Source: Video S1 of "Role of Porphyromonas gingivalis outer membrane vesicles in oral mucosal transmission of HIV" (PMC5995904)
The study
The authors mix HIV-1 with outer membrane vesicles shed by the oral bacterium Porphyromonas gingivalis, add them to cultured human oral keratinocytes (HOKs), which are non-permissive to HIV, and test what the vesicles do to the virus's interaction with these cells.

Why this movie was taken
It is the live-cell counterpart of images of fixed, immunostained cells. Vesicles of P. gingivalis strain 33277 are labelled with Alexa Fluor 594 (red); HIV-1 NL4.3 carries Vpr-GFP (green); overlapping red and green look yellow. The two were premixed for 15 min, then added to HOKs on a glass-bottom dish at 37 °C. No inhibitor is indicated for this movie; a companion movie uses dynasore, an endocytosis inhibitor. Single panel, fluorescence over a grey transmitted-light view of the cells. Confocal, 40x oil objective, images collected every 10 s; the related figure covers 60 min of incubation. No clock or scale bar is visible in the frames supplied, and the exact time of the first frame after addition is not stated.

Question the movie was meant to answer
Where are the virus and vesicle signals relative to the keratinocytes and to each other, and does this change over time?

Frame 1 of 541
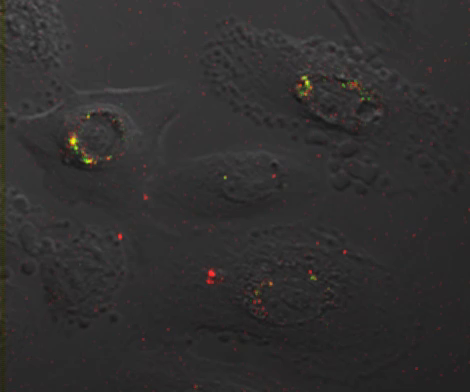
Oral keratinocytes line the mouth and normally resist HIV; like other epithelial cells, they have little or no CD4, the receptor the virus needs to fuse and enter. P. gingivalis vesicles offer a possible detour. They are small pieces of bacterial outer membrane carrying adhesins, proteases and LPS, and other work shows that epithelial cells endocytose them. A virion stuck to a vesicle could be carried in as cargo. Vpr-GFP rides inside the virion with its core, so its puncta report particles, not infection or viral gene expression.

Already in this first frame, two keratinocytes hold dense puncta around the nucleus, many carrying both labels, the place where late endosomes and lysosomes usually gather. Uptake and inward transport have therefore probably begun before filming, although one optical plane cannot exclude particles lying on the raised cell centre, and perinuclear autofluorescence could contribute. The loading is uneven: a lower cell has fewer puncta, mostly vesicle label with some overlap, and its neighbours have almost none. A vesicle-only clump and fine vesicle-label specks lie away from the nuclei, probably aggregated, surface-bound or free vesicles. Overlap fits virus–vesicle complexes, but separate entry into shared endosomes would look the same.

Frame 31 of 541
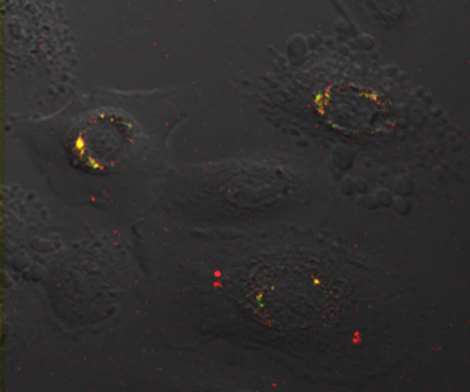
The keratinocytes keep their virus and vesicle cargo close to the nucleus over about 5 min (if each frame is one 10 s acquisition). In the upper blebbed cell, the far margin retracts, rounded blebs enlarge or rearrange, and the nucleus shifts. The perinuclear puncta move with it, so they are held by the cell, probably in endosomes or lysosomes tethered to the cytoskeleton, although firmly attached surface particles would move similarly. Blebbing suggests cortical contraction or stress; its cause is not shown.

In the lower cell, one spot beside the nucleus becomes a steady, brighter double-labelled punctum, while the cluster on the opposite side flickers in label balance. Cargo may be converging in one compartment, but focus shifts could contribute, and there is no clear overall rise in uptake.

Large vesicle-only clumps appear at new places and vanish, as expected of aggregates drifting in the medium; one pair beside the lower cell stays nearly fixed, probably stuck to the cell or dish. Neither carries obvious Vpr-GFP, so many vesicles travel without detectable virus.

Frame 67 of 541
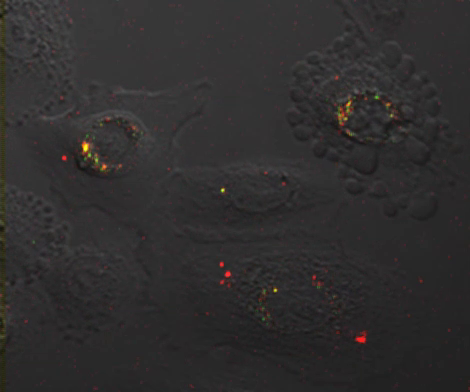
The upper blebbed keratinocyte is pulling in and losing its spread shape over about 6 min. Its flank withdraws toward the nucleus, the nuclear outline becomes rounder, and small blebs give way to fewer, larger ones. Blebs form where pressure pushes membrane off a weakened actin cortex; in healthy cells the cortex usually rebuilds and retracts them, so this growth suggests injury or early death. Gingipains cutting adhesions or light damage are possible causes. Cargo load alone is a poor explanation: the heavily loaded cell on the left stays spread, while blebbed cells at the left edge carry little label.

Cargo stays around the nuclei but is already fading. The left, upper and lower cells each lose about a third of their Vpr-GFP and about a fifth of their vesicle label. Acid would quench GFP first, though faster GFP bleaching would look the same.

The central, nearly empty cell gains one bright double-labelled punctum at its nuclear edge. It flickers in place before brightening, so a compartment may be filling or moving into focus. In the lower cell, the spot I called steady has dimmed and lost Vpr-GFP, weakening the case for convergence there. Vesicle-only clumps beside that cell stay close by, so they are probably attached.

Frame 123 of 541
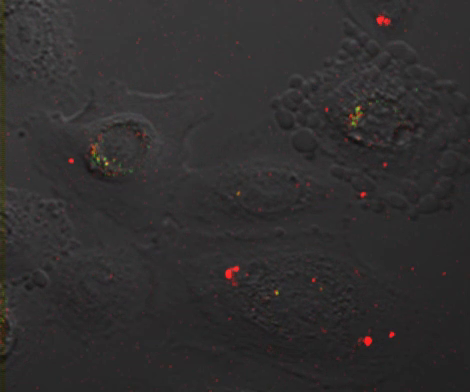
The keratinocytes are losing their perinuclear cargo over roughly 9 min rather than taking up more. Vpr-GFP falls by about two thirds in the left and lower cells and by about two fifths in the upper one, and vesicle label falls by about half in all three. The left cell loses its brightest double-labelled punctum, and the upper cell's cargo thins along much of the nuclear rim but stays as a double-labelled cluster on one side. Dispersal, degradation or acid quenching of GFP could explain this. The nuclei stay nearly as sharp, so a large focus shift is unlikely, and a vesicle spot outside the left cell keeps its brightness, so bleaching of the vesicle dye alone is a poor explanation; GFP bleaching remains possible. The central cell's punctum dims, brightens and dims again, weakening my filling explanation.

The upper cell continues to deteriorate: its blebs coalesce or swell, and the blebbed margin spreads outward, so the progressive pulling-in I described earlier does not continue. Large blebs that stay out suggest the cortex is failing to regain control of the membrane, probably through injury, though death is not shown.

Beside the lower cell, separate vesicle spots become a larger attached clump, probably by aggregation. It still shows no obvious Vpr-GFP.

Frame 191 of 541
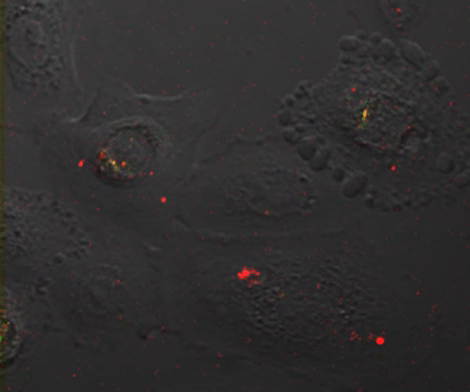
The lower keratinocyte appears to be working on the vesicle aggregates attached to it. Over about 11 min, the larger aggregate changes from compact spots into a ragged patch, mostly from the halfway point on, and fine specks spread from both aggregates on the sides facing the nucleus. The cell could be drawing fragments inward along its surface or endocytosing them, although passive break-up would look similar. These fragments still lack obvious Vpr-GFP. The cell's own double-labelled punctum shifts repeatedly in label balance and ends faint, with little other perinuclear label left; the central cell's is lost.

In the left cell, the perinuclear arc shrinks to a few puncta on one side, with little Vpr-GFP-only signal left. Acid quenching or degradation in lysosomes is plausible, but focus and bleaching remain alternatives. The upper cell's cargo draws together beside the nucleus into a compact, elongated double-labelled focus within the first 2–3 min and keeps roughly that form. Clustering of endosomes would do this, but fusion is unproven. Its blebs keep changing size and place, so my suggestion of a failing cortex was too strong.

Slow drift of the whole field brings a rounded cell into view at the lower-left edge, and it too carries both labels around its nucleus.

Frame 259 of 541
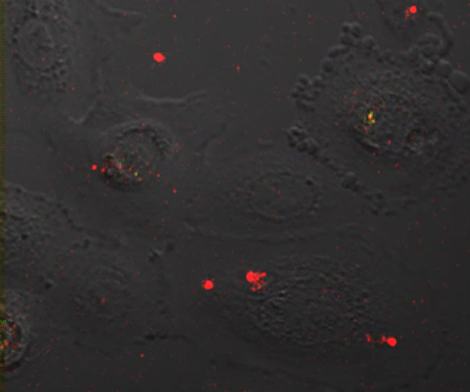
Vesicle aggregates keep collecting on keratinocytes, but the cells still show no clear rise in virus uptake over about 11 min. The cell at the top edge gains a larger vesicle aggregate that persists, probably attached, with no obvious Vpr-GFP. Beside the lower cell, both aggregates stay attached and change shape back and forth, and their specks do not advance toward the nucleus, so I overread them as being worked on by that cell.

Outside the left cell, one vesicle spot moves slightly closer to the nuclear cluster, as surface flow or inward endosome transport would produce. That cluster loses about two thirds of its remaining Vpr-GFP but little of its vesicle label. The upper cell's double-labelled focus, under the same light, keeps nearly all its Vpr-GFP. Bleaching across the field therefore cannot be the whole cause; the two cells probably differ in how they acidify, degrade or hold the cargo. The focus supports a stable compartment or cluster, though not fusion.

The upper cell's large blebs on the side facing the central cell shrink early to a chain of small ones, while others remain large elsewhere. Local cortical recovery would explain this, but passive deflation or bleb shedding could too.

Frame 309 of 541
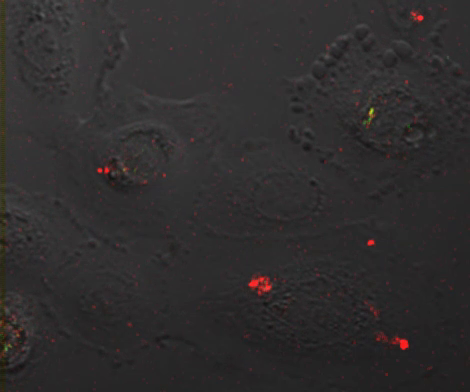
The keratinocytes still hold much more vesicle material outside or at their margins than beside their nuclei, and virus uptake does not visibly rise over about 8 min. On the lower cell, the larger attached aggregate opens into a cluster of distinct spots, mainly in the second half, so loosely bound vesicles are probably rearranging or coming apart. Specks near its other aggregate appear closer to the nucleus only at the end, too late to establish inward transport. Another aggregate touches the upper cell's blebbed margin and is gone within a minute, so contact does not guarantee capture.

Beside the left cell, the approaching vesicle spot and a neighbour hold as a pair at the edge of the nuclear cluster, weakening the case for continuing inward transport. The upper cell retains its double-labelled focus, with no loss of Vpr-GFP despite flickering label balance, consistent with a long-lived compartment, while its blebs shrink in places and enlarge elsewhere. The upper-left cell's margin becomes ruffled, probably through actin remodelling or partial retraction.

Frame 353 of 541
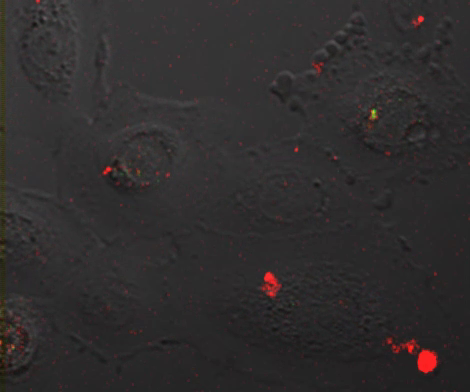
The lower keratinocyte holds its vesicle aggregates loosely at its edge, without clear uptake, over about 7 min. The aggregate I described as opening apart becomes compact again and shifts slightly toward the nucleus, so it rearranges reversibly; surface flow could carry it, but endocytosis is not shown. At the opposite edge, specks near the nucleus come and go without advancing, which argues against steady inward transport. A much larger vesicle aggregate enters from outside the field and travels up beside them in the last 20–30 s, so it is delivered by the medium rather than grown there; whether it binds is unknown. It carries no obvious Vpr-GFP.

Beside the left cell's nuclear cluster, the vesicle pair gradually closes into one elongated spot, consistent with clustering on the membrane or in endosomes. The upper cell keeps its double-labelled focus, again suggesting a retained compartment, while some large blebs shrink and one corner bulges, so its cortex is still remodelling or passively deforming. Vesicles touch that margin in the last frame, but an aggregate on the upper-left cell came and went, so contact alone does not establish capture.

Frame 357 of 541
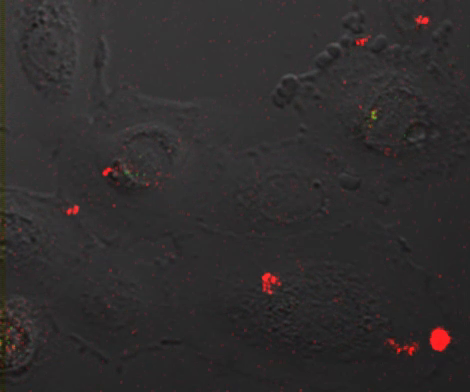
The medium, rather than the keratinocytes, appears to be moving the loose vesicle aggregates over these 40 s or so. Three of them shift in roughly the same direction: one travels along the upper cell's blebbed margin, one arrives near the left-hand cells and keeps going, and the very large one leaves the specks beside the lower cell. A shared heading across separate cells fits convection better than surface transport by each cell, although weak contacts may slow the aggregates. The large one therefore touched without binding firmly. The aggregates on the lower and top-edge cells and the elongated spot beside the left cell's nuclear cluster stay nearly fixed, which supports attachment to the cell or dish.

None of the moving aggregates carries obvious Vpr-GFP. The upper cell keeps its double-labelled focus by the nucleus, so older cargo stays put while new material passes. Its marginal blebs regroup within tens of seconds, too fast for growth but normal for pressure-driven membrane movement; passing flow could also shift loosely held blebs.

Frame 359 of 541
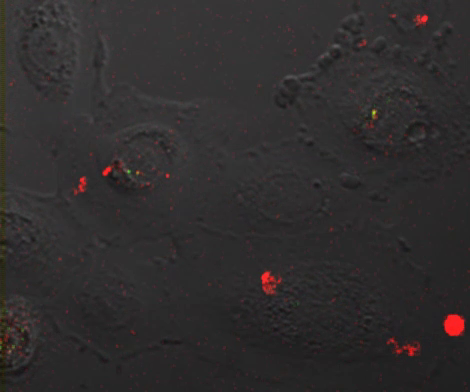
Medium flow still seems to carry the loose vesicle aggregates past the keratinocytes over these 20 s or so, while the cells' own cargo stays put. The aggregate near the left-hand cells and the very large one both keep heading toward the upper side of the culture, but their individual steps differ in direction. Flow alone is therefore too simple; tumbling or brief contacts probably add to it. At the upper cell's blebbed margin, the visible aggregate gives way to smaller spots in changing places, and one appears beside the top-edge cell. It may have broken up and moved on, or other aggregates may be passing, so capture there remains unproven.

The lower cell's two aggregates and the left cell's elongated spot hold position, again supporting attachment. Beside the left nucleus, one Vpr-GFP punctum is brighter at the end, within its usual flicker, and the upper cell keeps its double-labelled focus. The drifting aggregates show no obvious Vpr-GFP, so nothing here indicates new virus uptake.

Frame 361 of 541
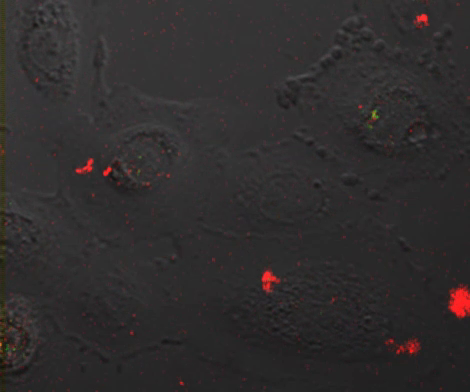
The loose vesicle aggregates keep moving past the keratinocytes over these 20 s or so, but not at a common pace. The very large one makes nearly all its advance in the first 10 s, then almost stops; the one near the left-hand cells turns as it moves, slowing less. Tumbling in uneven flow, with brief contacts, would explain this. The large aggregate's compact disc becomes ragged, so it may be loosening or rolling through the focal plane, and its pause is too short to show binding.

The small spots at the upper cell's blebs and beside the top-edge cell are gone, giving no evidence of capture there. The lower cell's two aggregates change shape in place, like loosely packed material with a firm anchor.

The left cell's Vpr-GFP punctum fades again, confirming flicker. The upper cell's double-labelled focus looks more elongated, with Vpr-GFP-rich spots beside it, but within its usual variation; no new virus uptake is evident.

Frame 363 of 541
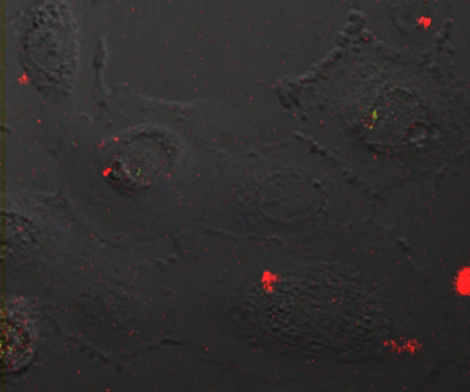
Medium flow keeps moving the loose vesicle aggregates past keratinocytes that are not clearly taking any in over these 20 s or so. The very large aggregate resumes its advance and begins to leave the field, so its earlier pause was not binding. It looks compact again on the way, so its raggedness was more likely rolling through the focal plane than the loosening I also suggested.

The aggregate beside the left cell shrinks to a small clump, then to faint specks at that cell's upper nuclear margin. It may be breaking up on the surface or lifting out of focus over the raised cell centre; 20 s is short for a cell to engulf so much material. Another aggregate sweeps in and reaches the upper-left cell's edge, too recently to judge capture.

The lower cell's two aggregates and the left cell's elongated spot stay anchored. Vpr-GFP only flickers beside the left nucleus and in the upper cell's double-labelled focus, so new virus uptake is not evident.

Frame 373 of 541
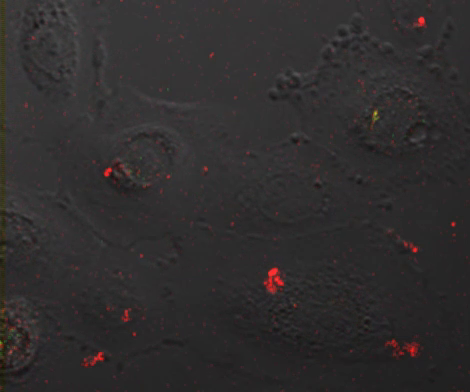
Medium flow is carrying loose vesicle aggregates across the keratinocytes without clear capture over about 100 s. The very large one has gone by 30 s, and nothing remains where an aggregate touched the upper-left cell. As the specks on the left cell's nuclear margin disappear, a ragged aggregate emerges beyond that cell and moves off along the same heading. It is probably the same one, riding over the raised cell centre out of focus, so the surface break-up I suggested is less likely. Other clumps follow one another past the lower-left cell, and a loose string drifts from above the lower cell to its border with the central cell, too recently to judge binding.

The anchored aggregates stay put. The upper cell's double-labelled focus persists with flickering label balance, and no new virus uptake is evident. That cell's margin forms larger, rounder blebs, first at its outer corner, so its cortex still yields to internal pressure.

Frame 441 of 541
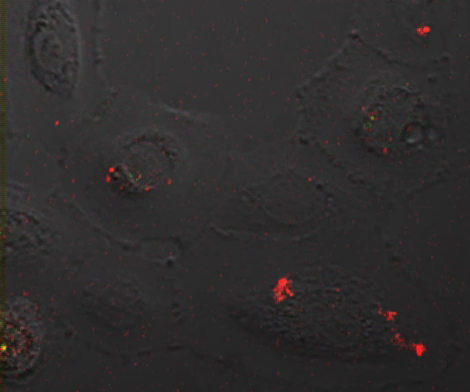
The upper keratinocyte appears to be regaining control of its margin. Over about 11 min its large blebs shrink steadily, leaving a straighter edge with only fine beads. Actin cortex rebuilding beneath the membrane would explain this and argues against the early death I suggested, although bleb shedding or passive deflation remains possible. Meanwhile its double-labelled focus dims, losing about half its Vpr-GFP in the first 3 min and about four fifths by the end, with a smaller loss of vesicle label. It ends as small Vpr-GFP-rich and vesicle-rich spots. The cargo may be dispersing or being degraded, or leaving focus, so the stable compartment I inferred was not permanent.

On the lower cell, one aggregate extends a broken chain of vesicle spots along the cell edge. The chain appears, nearly vanishes, then returns, so loose material is rearranging or newly sticking there; it does not advance inward. The string at the cell border and the clumps touching the upper cell leave, again without capture.

The rounded cell at the lower-left edge shows a bright double-labelled punctum that enters from the edge of the view as the field slowly drifts. It is therefore best read as older cargo carried into view, not new uptake.

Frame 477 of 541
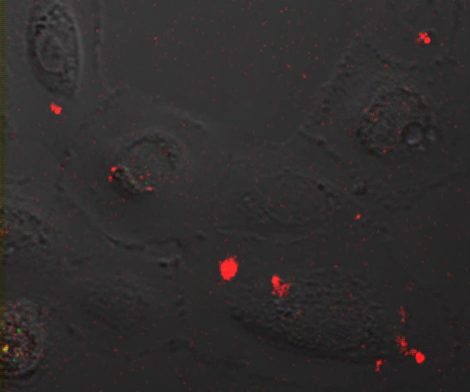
The medium keeps delivering vesicle aggregates to the keratinocytes over about 6 min, still without clear uptake. A very large one enters from below in the last 2 min and travels steadily toward the lower cell, ending close to its anchored aggregate, too recently to judge binding. A clump at the central cell's nuclear edge is gone a minute after it appears. The chain along the lower cell stays attached but gains and loses links without advancing inward. None of this material carries obvious Vpr-GFP.

The upper cell slowly draws in its outer corner on the side facing the left cell, leaving a beaded edge. My reading of recovery was therefore incomplete: large blebs remain absent, but contraction or weakening adhesion is still retracting the margin. Its Vpr-GFP fades further and is barely visible at the end, consistent with dispersal or degradation, or loss of focus.

The rounded lower-left cell retains its double-labelled punctum throughout, suggesting held cargo rather than a passing particle. Beside the left nucleus, Vpr-GFP only flickers.

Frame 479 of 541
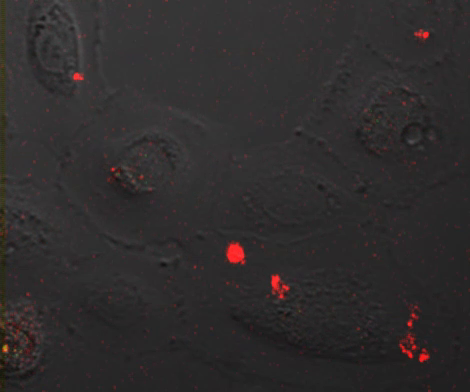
Medium flow is still carrying loose vesicle aggregates past the keratinocytes over these 20 s or so, and it may also be feeding material onto an anchored one. The very large aggregate keeps advancing past the near edge of the lower cell without touching the aggregate held there, so its approach in my last note was a pass-by rather than binding. Another clump speeds up slightly as it moves over the margin of the upper-left cell on a similar heading, too recently to judge capture.

At the lower cell's far edge, a small clump drifts up to the chain and is no longer separate, while the chain leans away from the cell and its lower part looks fuller. The clump probably stuck to vesicles already there, though overlap remains possible. A chain bending in flow suggests much of it is only loosely tethered outside the cell.

Vpr-GFP merely flickers in the lower, left and upper cells, and the rounded cell keeps its double-labelled punctum; no new virus uptake is evident.

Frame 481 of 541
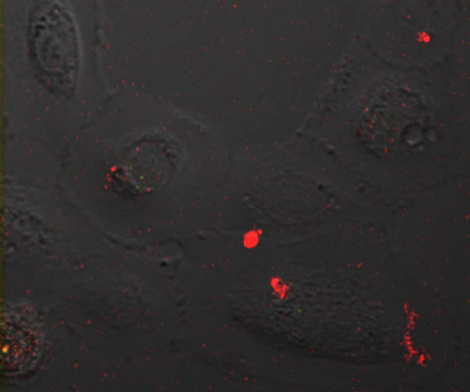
Medium flow carries loose vesicle aggregates past the keratinocytes over these 20 s or so, and the cells still capture none of them visibly. The clump on the upper-left cell leaves its margin within 10 s and is gone by the next acquisition, so that contact was passing. The very large aggregate moves faster than in its last step, then only slightly slower as it turns along the border between the lower and central cells, so the cells are not holding it there. Its outline roughens and then smooths, and its small side lobe changes sides, as a rolling particle's would.

The chain at the lower cell's edge rearranges from separate clusters into a thin, nearly continuous strand. Its lower end stays put, supporting a firm anchor there, while its upper end swings back toward the cell, so the outward lean I noted was not a steady response to flow.

The lower cell's punctum shifts toward Vpr-GFP, and Vpr-GFP spots reappear in the left and upper cells, all within their usual flicker. The rounded cell keeps its double-labelled punctum, so new virus uptake is not evident.

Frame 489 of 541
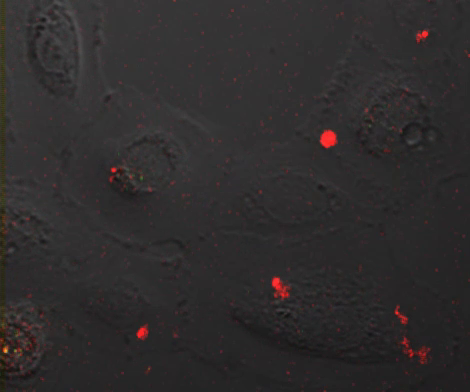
The keratinocytes let another very large vesicle aggregate pass over them without capturing it. Over about 80 s it nearly halts for one acquisition at the border, then crosses the central cell's nucleus at a faster pace and reaches the upper cell's margin. It rolls as it goes, its side lobe trailing. The halt may be brief contact, but it was not lasting binding; medium flow over the cell surface explains the path better than intracellular transport. The upper cell's marginal beads multiply, then are missing once the aggregate has passed, perhaps through bleb retraction, displacement or loss of focus.

The lower cell's chain breaks and rejoins repeatedly around its fixed lower end, supporting loose vesicle contacts outside the cell. A strand beside it lasts only one acquisition.

In the rounded cell, a second double-labelled punctum appears beside the first midway and persists, though weaker at the end. Cargo may have split or moved into focus. No drifting aggregate carries obvious Vpr-GFP, so new virus uptake remains unproven.

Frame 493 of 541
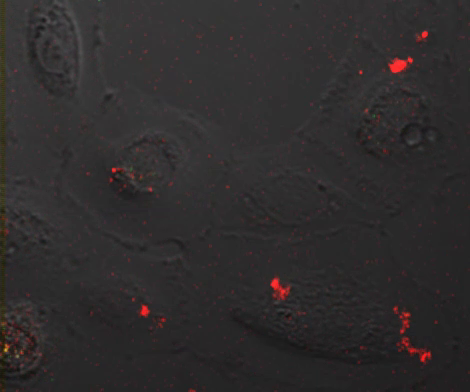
The upper keratinocyte lets the very large vesicle aggregate pass without capturing it. Over about 40 s the aggregate crosses the cell from its margin, turns and slows beside the nucleus, then speeds up around it toward the top-edge cell. A path that skirts the thick nuclear region fits medium flow deflected by the raised cell body; brief weak contact could add to the slowing. Its outline changes at each step and a side lobe reappears at the end, as rolling would produce. It shows no obvious Vpr-GFP.

Near the lower-left cells, a compact clump gives way to ragged specks, then a compact clump again at a slightly different place. One aggregate may be tumbling through focus, or several may be passing. The lower cell's chain again breaks and rejoins around its fixed lower end.

The rounded cell keeps its main double-labelled punctum, but the second flickers and is hard to follow, weakening my suggestion that cargo split. New virus uptake is still not evident.

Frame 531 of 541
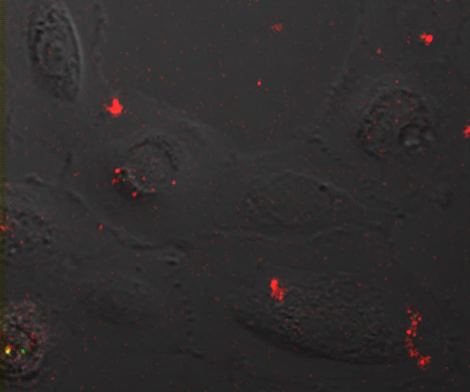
The keratinocytes remodel their margins while most vesicle traffic still passes over them, with no clear new uptake over about 6 min. The very large aggregate passes the top-edge cell and leaves the field within about 70 s; the aggregate anchored on that cell stays, so contact in passing again leads to no capture. The edge facing the lower cell, among the lower-left cells, develops a row of small beads from about the third minute, and a thick fold at their border with the left cell flattens. Retracting membrane or actin ruffling would produce both. Clumps touch the upper cell's nuclear rim and the lower cell's tip, then leave within one or two minutes; one near the upper-left cell arrived too recently to judge.

The lower cell's chain straightens and loosens into separate spots around its fixed lower end, again suggesting weak vesicle contacts outside the cell.

In the rounded cell, the double-labelled punctum persists, and a weaker one stays nearby over much of the last two minutes. The weaker one flickers between Vpr-GFP, vesicle label and both, so it gives no sign that virus and vesicles have separated; refocusing or movement of existing cargo could bring it out. The left cell's remaining spots are mainly vesicle label, consistent with GFP quenching, degradation or bleaching.

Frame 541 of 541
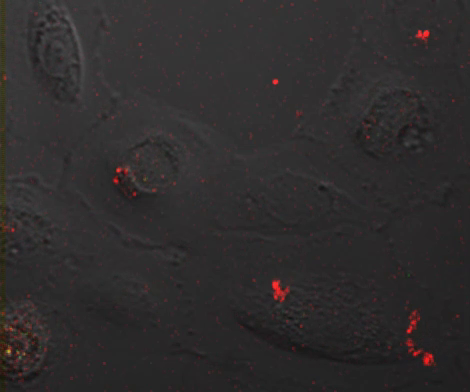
The left keratinocyte keeps its vesicle cargo beside the nucleus while flow carries loose material away, with no clear new uptake over about 100 s. The clump near the upper-left cell moves off within 20 s, appears to blur and sharpen as it rolls through focus, and leaves past the top, so that contact was not capture. A smaller vesicle spot follows a similar heading past the left cell. The lower cell's chain still breaks and rejoins around its fixed lower end.

In the rounded cell, the double-labelled punctum persists; its dimmer last frame is within its usual flicker. The weaker punctum beside it is no longer distinct, through cargo movement, focus or GFP quenching.

Overall, the movie shows perinuclear virus and vesicle label present from the start and later reduced. The left cell ends with almost no Vpr-GFP but roughly an eighth of its vesicle label, while vesicle aggregates without obvious Vpr-GFP keep arriving outside. That fits early uptake followed by dispersal, quenching or degradation. Bleaching alone does not fit, because the upper cell held its Vpr-GFP for almost half an hour while the left cell lost its own, but bleaching, focus loss and surface binding may contribute. Infection is not shown.

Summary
The vesicles are adhesive bacterial membrane fragments that may carry attached HIV-1 into keratinocytes by endocytosis; Vpr-GFP tracks virus particles, not infection. At 10 s per frame (about 90 min in all, longer than the 60 min the figure covers), the movie begins with double-labelled puncta already around several nuclei, so probable uptake preceded filming. The cargo then fades early. By about 20 min the left and lower cells have lost about four fifths of their Vpr-GFP and over half of their vesicle label, and the lower cell keeps almost none by about 32 min. The upper cell's cargo condenses into one double-labelled focus that holds its Vpr-GFP from about 32 to 59 min, then is nearly gone by about 80 min. A rounded cell brought in by field drift still holds label at the end. Dispersal, acid quenching or degradation could explain the losses. Bleaching alone does not, because the left cell went on fading under the same light while the upper cell held. Large vesicle aggregates without obvious Vpr-GFP drift past in moving medium; others stay anchored to the lower and top-edge cells or the dish, rearranging without clear uptake. The upper cell's blebs enlarge, then shrink, so it is not simply dying.

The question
The movie answers this partly. Virus and vesicle labels overlap beside the nuclei of some keratinocytes (frame 1), and vesicle label alone dominates the outside and cell margins (frames 259, 361, 479). The pattern changes: overlap persists in the upper cell in frames 259 and 361, then is largely gone there by 479, while the rounded cell keeps some at 479 and 541. This fits early uptake into shared perinuclear compartments. The dynasore companion supports that: in a different field, its cells show at most faint perinuclear specks, while vesicle aggregates lodge outside them. Other work found that dynasore reduces entry of these vesicles into oral keratinocytes (PMC4760928). One field, with its own focus and settings, is still weak evidence. The entry step itself is not seen, and a single plane cannot separate internal from surface particles. Overlap does not prove physical virus–vesicle complexes, and without a virus-only movie we cannot say that vesicles cause the entry. In other cells Vpr leaves the viral core after fusion and gathers in the nucleus (PMC4625717); no such nuclear rise is visible here, though a weak, diffuse one would be missed.

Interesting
First, neighbouring keratinocytes differ greatly in cargo from frame 1, and later in how long they keep it: between about 32 and 59 min the left cell loses most of its remaining Vpr-GFP while the upper cell's barely changes. Differentiation state, surface receptors, local dose or lysosomal activity could matter. I am confident of the difference, not its cause; quantify puncta per cell in z-stacks with differentiation and endosome markers.

Second, the upper cell's blebs enlarge, then give way to a thin beaded edge by frame 479. This may be injury followed by cortical recovery, though shedding or deflation could look similar. Confidence is moderate. Test with an actin reporter, a viability dye, gingipain-deficient vesicles and a no-vesicle control under the same illumination.

Third, a vesicle spot outside the left cell's nuclear cluster (frame 259) closes on it, and vesicle-only puncta line a dark pocket beside the nucleus at the end. This could be slow, virus-free vesicle uptake, or surface clustering over a fading older cargo. Confidence is low. Use an extracellular quencher, lysosome markers and a pH-insensitive virus label.

